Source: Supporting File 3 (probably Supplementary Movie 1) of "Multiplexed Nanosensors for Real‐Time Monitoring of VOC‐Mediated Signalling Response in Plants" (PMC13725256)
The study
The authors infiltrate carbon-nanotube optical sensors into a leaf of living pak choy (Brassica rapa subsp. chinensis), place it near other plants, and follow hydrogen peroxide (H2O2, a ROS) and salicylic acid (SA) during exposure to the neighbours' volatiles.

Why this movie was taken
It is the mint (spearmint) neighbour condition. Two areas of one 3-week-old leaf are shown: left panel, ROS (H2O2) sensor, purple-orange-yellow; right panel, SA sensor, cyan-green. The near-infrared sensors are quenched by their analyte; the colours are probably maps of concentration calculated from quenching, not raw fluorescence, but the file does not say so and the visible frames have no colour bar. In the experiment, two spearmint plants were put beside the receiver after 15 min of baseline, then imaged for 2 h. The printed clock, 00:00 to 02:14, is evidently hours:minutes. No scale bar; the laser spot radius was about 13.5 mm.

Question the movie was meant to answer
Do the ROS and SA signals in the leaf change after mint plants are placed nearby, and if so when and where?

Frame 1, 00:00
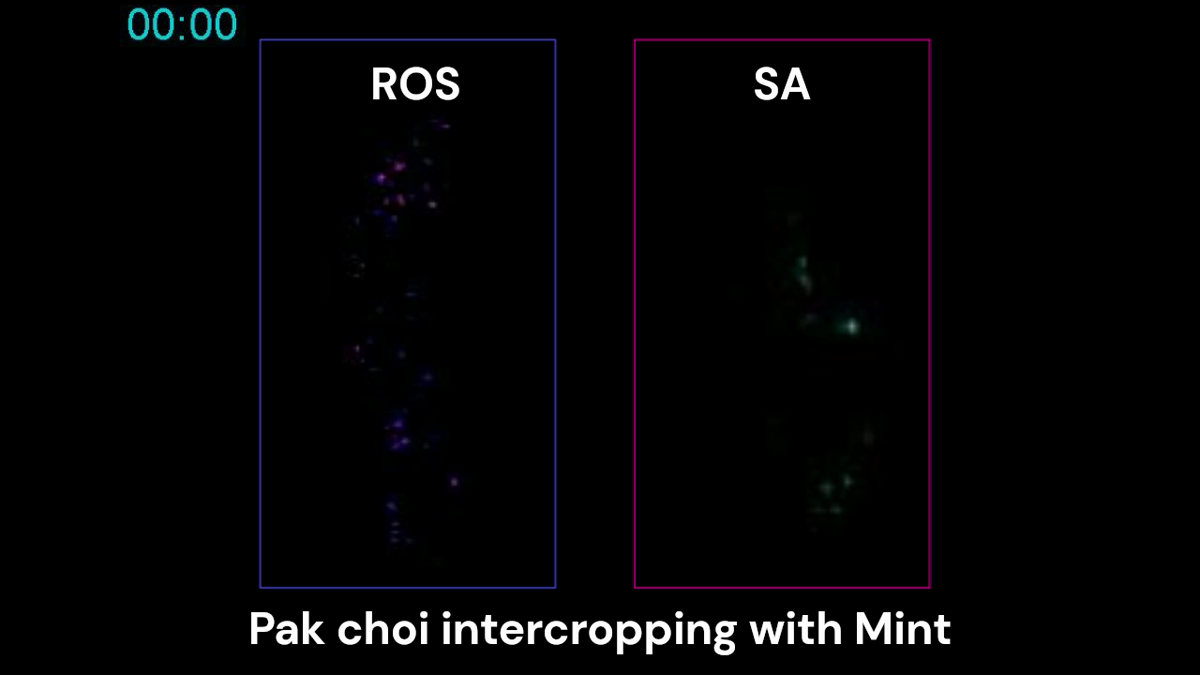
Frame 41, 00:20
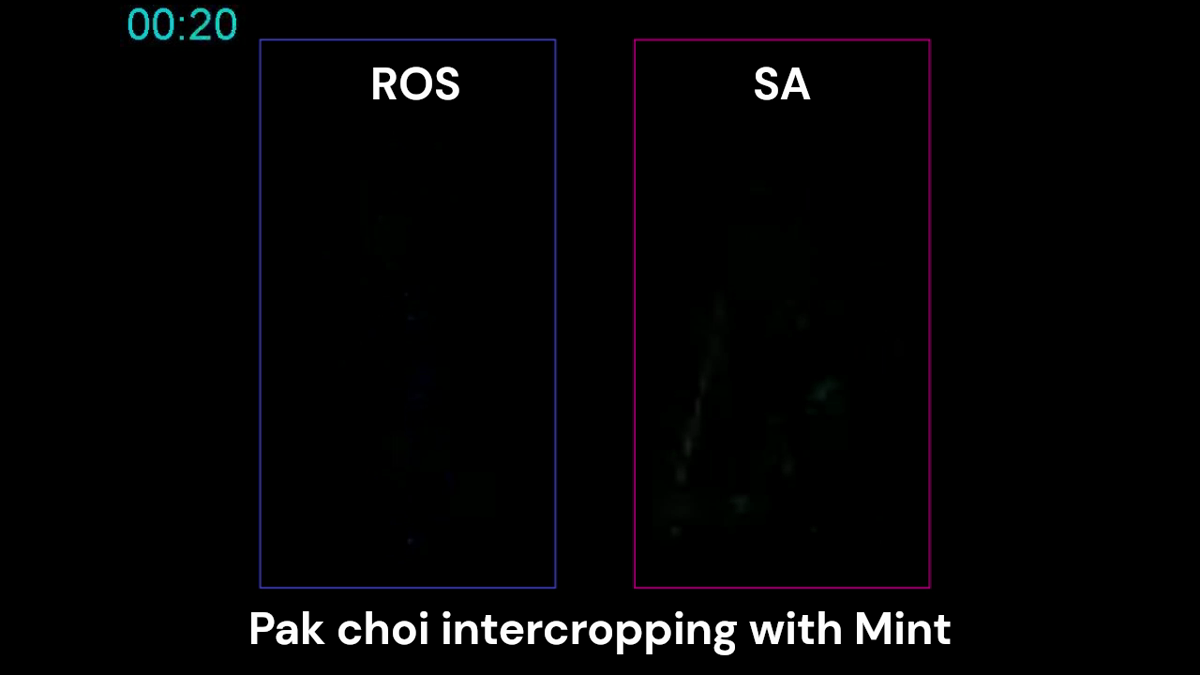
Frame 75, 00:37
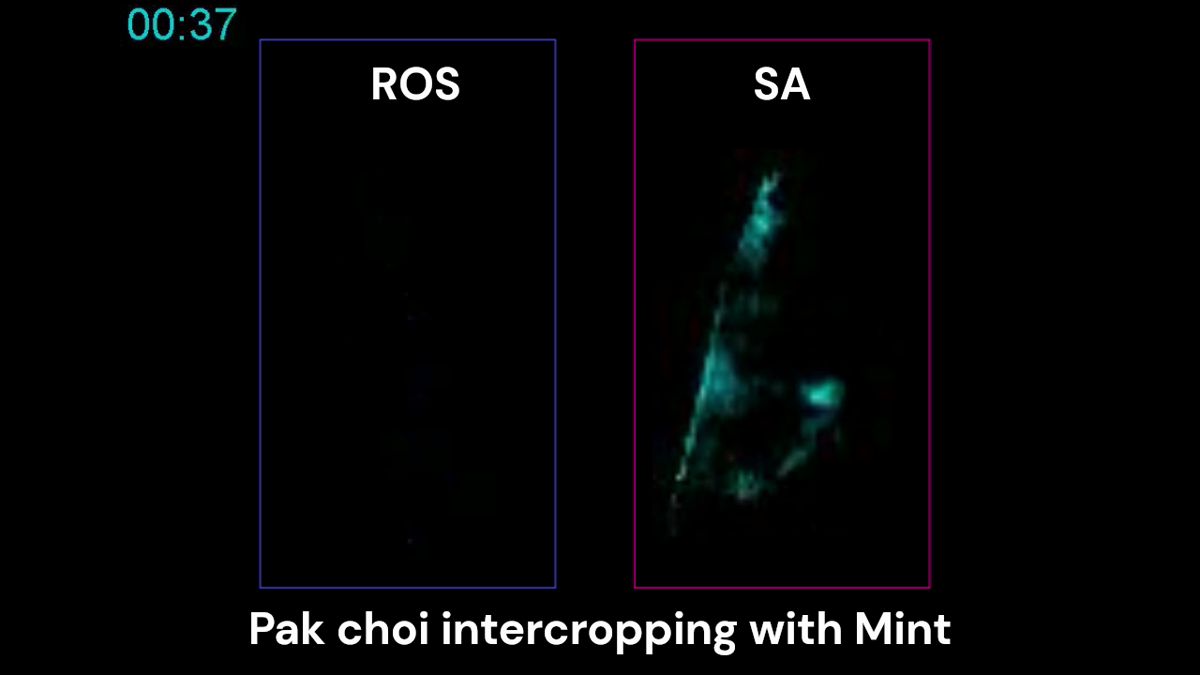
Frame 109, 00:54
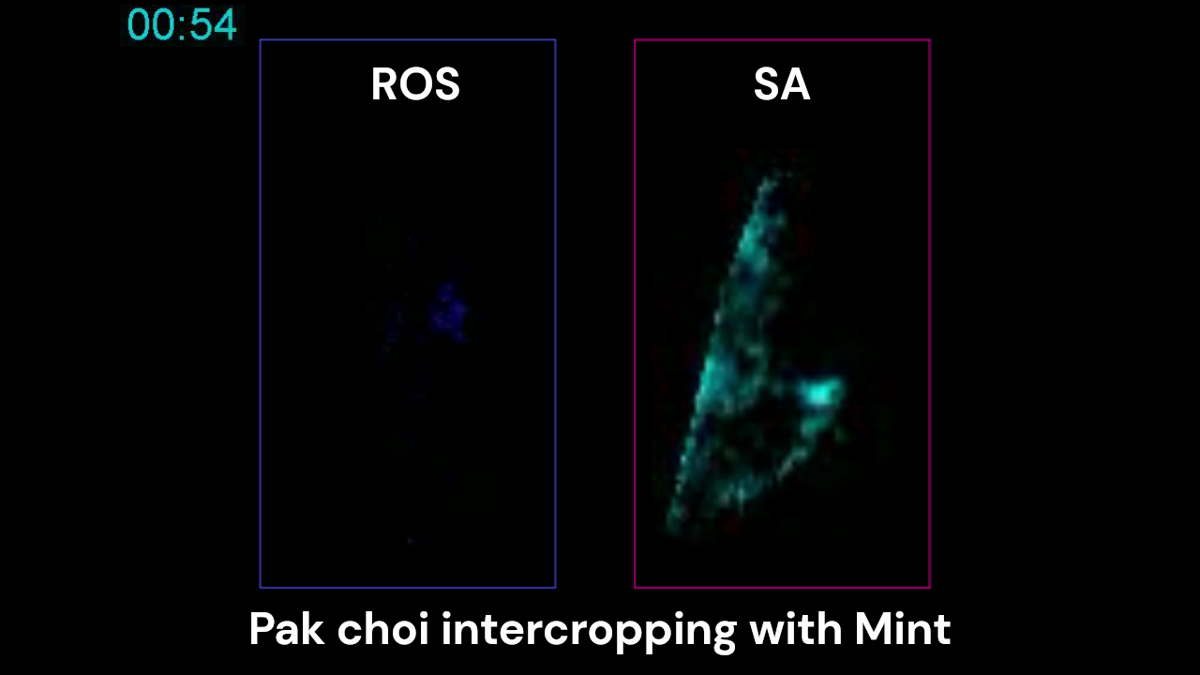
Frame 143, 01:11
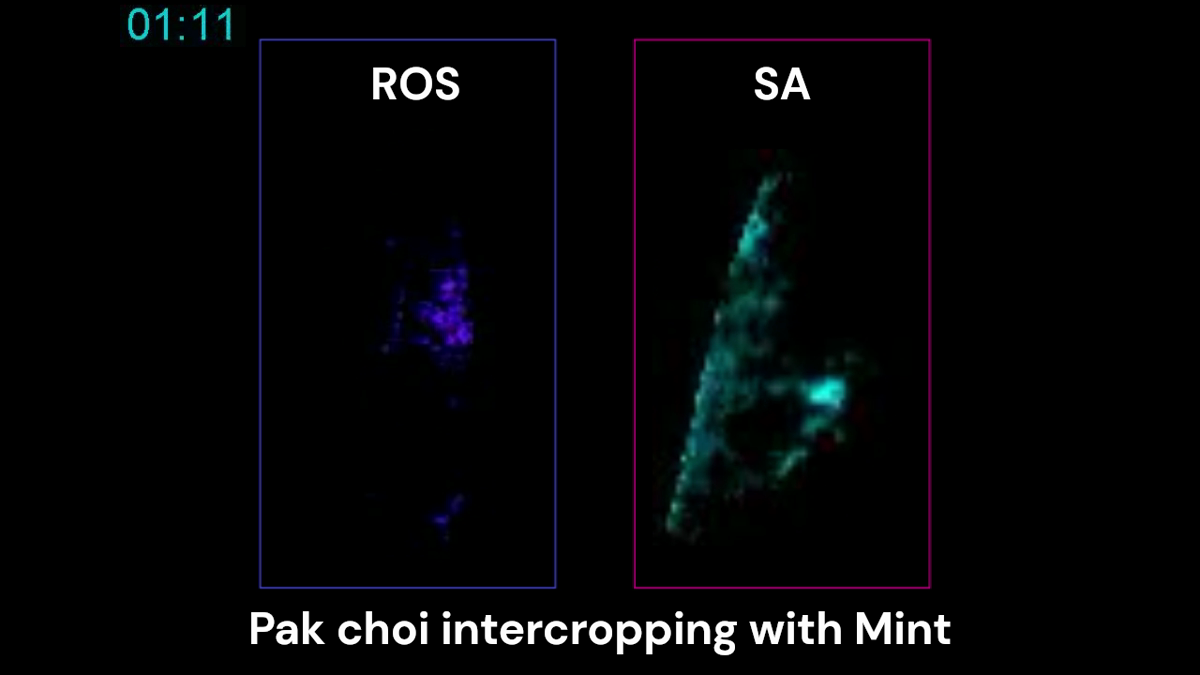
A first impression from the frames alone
SA rises about half an hour before H2O2, the reverse of the usual order. The SA sensor reports clear signal by 00:23 and a broad response by 00:37, while the ROS area stays at background until about 00:48. Textbook defence, and to my knowledge the earlier pak choi sensor work on light, heat and pathogen stress, put an early H2O2 burst before SA. An SA-first response could mean that neighbour volatiles release SA from conjugates or methyl salicylate without an H2O2 trigger, and that later H2O2 is downstream or independent. The two areas are separate and sensor thresholds may differ, so an earlier H2O2 rise in the SA area could be missed.

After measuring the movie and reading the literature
Mint neighbours raise leaf salicylic acid before peroxide
In the one pak choy leaf filmed beside mint, the salicylic acid sensor lights up roughly half an hour before the hydrogen peroxide sensor; this is really in the movie, but it is already a headline result of the source paper.

What cannot be tested comes first. The two sensors sit in different parts of one leaf; no swap or shared-area test is in the movies or found in the paper, and nothing here tests where the salicylic acid (SA) comes from or whether it drives the later hydrogen peroxide (H2O2).

What is seen: in the one mint movie, SA appears before H2O2 in 12 of 12 threshold settings, at 17-36 against 48-77 min, a lag of 27-41 min. Panel means agree (20.9 against 47.8 min), and at sixfold gain the H2O2 patch is first seen at frame 97. In the one basil movie the same code gives lags of -9.5 to +4.5 min, so the H2O2 panel is not simply slow.

A further check cut both ways. The first SA trace, frames 33-42, is mostly a thin line on the straight border of the SA area, starting as the mint arrives, and may be leaf movement. With borders removed SA still leads in 16 of 16 settings, while in basil SA trails slightly in all 16. But in the mint interior at half coverage the lead falls to 10-12 min. First appearance is robustly SA-first; 'half an hour' applies to first appearance, not to spread. The baseline is also imperfect: many early frames are bit-identical, spots at 00:00 fade before mint arrives, and video encoding may shift onsets by minutes.

The finding is not new. The source abstract states SA at 30 min followed by ROS; the results give onsets of 30 and 53 min in five plants, no response to pak choy neighbours, and a contrast with the usual rapid burst. Carvone alone repeats the order, and the H2O2 rise resists DPI. The first reader's recollection also holds: under light, heat and pathogen stress in this plant H2O2 precedes SA.

Mechanism is open. The authors' separate-threshold model is a fit. SA driving H2O2 is possible, since added SA raises mitochondrial H2O2 within 10-30 min, but at doses well above the 6.6 uM here. Release from stored SA is the reader's inference; unchanged SA-synthesis genes at 2 h are compatible but too late to test it, and the same group already suggested conjugate release for light and heat.

No figure image could be opened, so plots were judged from captions and text. Verdict: observation confirmed in 1 of 1 mint leaf, already reported; extra mechanism untested; low interest.

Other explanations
1. H2O2 downstream of SA (about 20 %). For: added SA raises mitochondrial H2O2 from about 10 min, strongly by 30 min; an SA-H2O2 loop is known; would fit DPI insensitivity (inference). Against: basil and eugenol give SA and H2O2 together; SA doses there were 50 uM and up against 6.6 uM here; the authors model SA as negative feedback. Not excluded; needs SA-depleted plants. 
2. Location, sensitivity or display-floor effect (about 20-25 %). For: separate areas, frozen baseline, shrinking interior lag. Against: basil shows no such lead with the same two panels; the same sensor pair sees H2O2 before SA under light, heat and pathogen stress. Needs a swap; cannot be run. 
3. Handling, leaf movement or mask-edge artefact. As the whole effect about 5-8 %; as the cause of the first few minutes of SA signal it is likely. Against the whole effect: SA still leads with 40 px of edge removed, 16 of 16 settings; reference normalisation and pak choy control in the text. 
4. Brief early H2O2 burst missed. Against: 30-s frames, none seen in the ROS panel, which did show spots at 00:00. For: the floor and the other leaf area prevent exclusion. 
5. SA release from conjugates or methyl salicylate: possible, untested.
Options overlap; figures are rough.

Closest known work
Nearest: PMC13725256 (source, opened): identical finding and movie, plus replicates, controls, LC-MS, carvone and DPI. Nothing in the observation is left as new. 
PMC10997764 (Ang 2024, opened by passages): same plant and sensor pair; for light, heat and pathogen stress H2O2 came within minutes and SA later (22.5, 35.5, 87 min); wounding gave no SA onset. Already suggests conjugate release for early SA under light and heat. Differs: stress, opposite order. 
PMC6707303 (opened by passages): volatile pinenes induce SA-associated immunity; no SA/H2O2 timing in the passages read. 
PMC4374720 (opened by passages): added SA triggers mitochondrial H2O2 from about 10 min; Arabidopsis. 
PMC12869259 (opened by passages): SA-H2O2 loop in tomato; no volatiles. 
PMC11237191 (not opened, search result only): spearmint carvone acts through the gas phase on microtubules.
Left untested rather than new: where the early SA comes from, and whether it drives the later H2O2.

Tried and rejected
Colour-map inversion to concentration: no tested map fitted, dropped. Linear back-extrapolation of onsets: meaningless for biphasic SA (-39.8 min), dropped. First codec test failed for memory, rerun. Idea that the SA lead is only the border line: rejected by edge removal, though it does explain the very first trace. Idea of a generally slower H2O2 panel: not supported by basil. Figure and supplement-page images: not available.

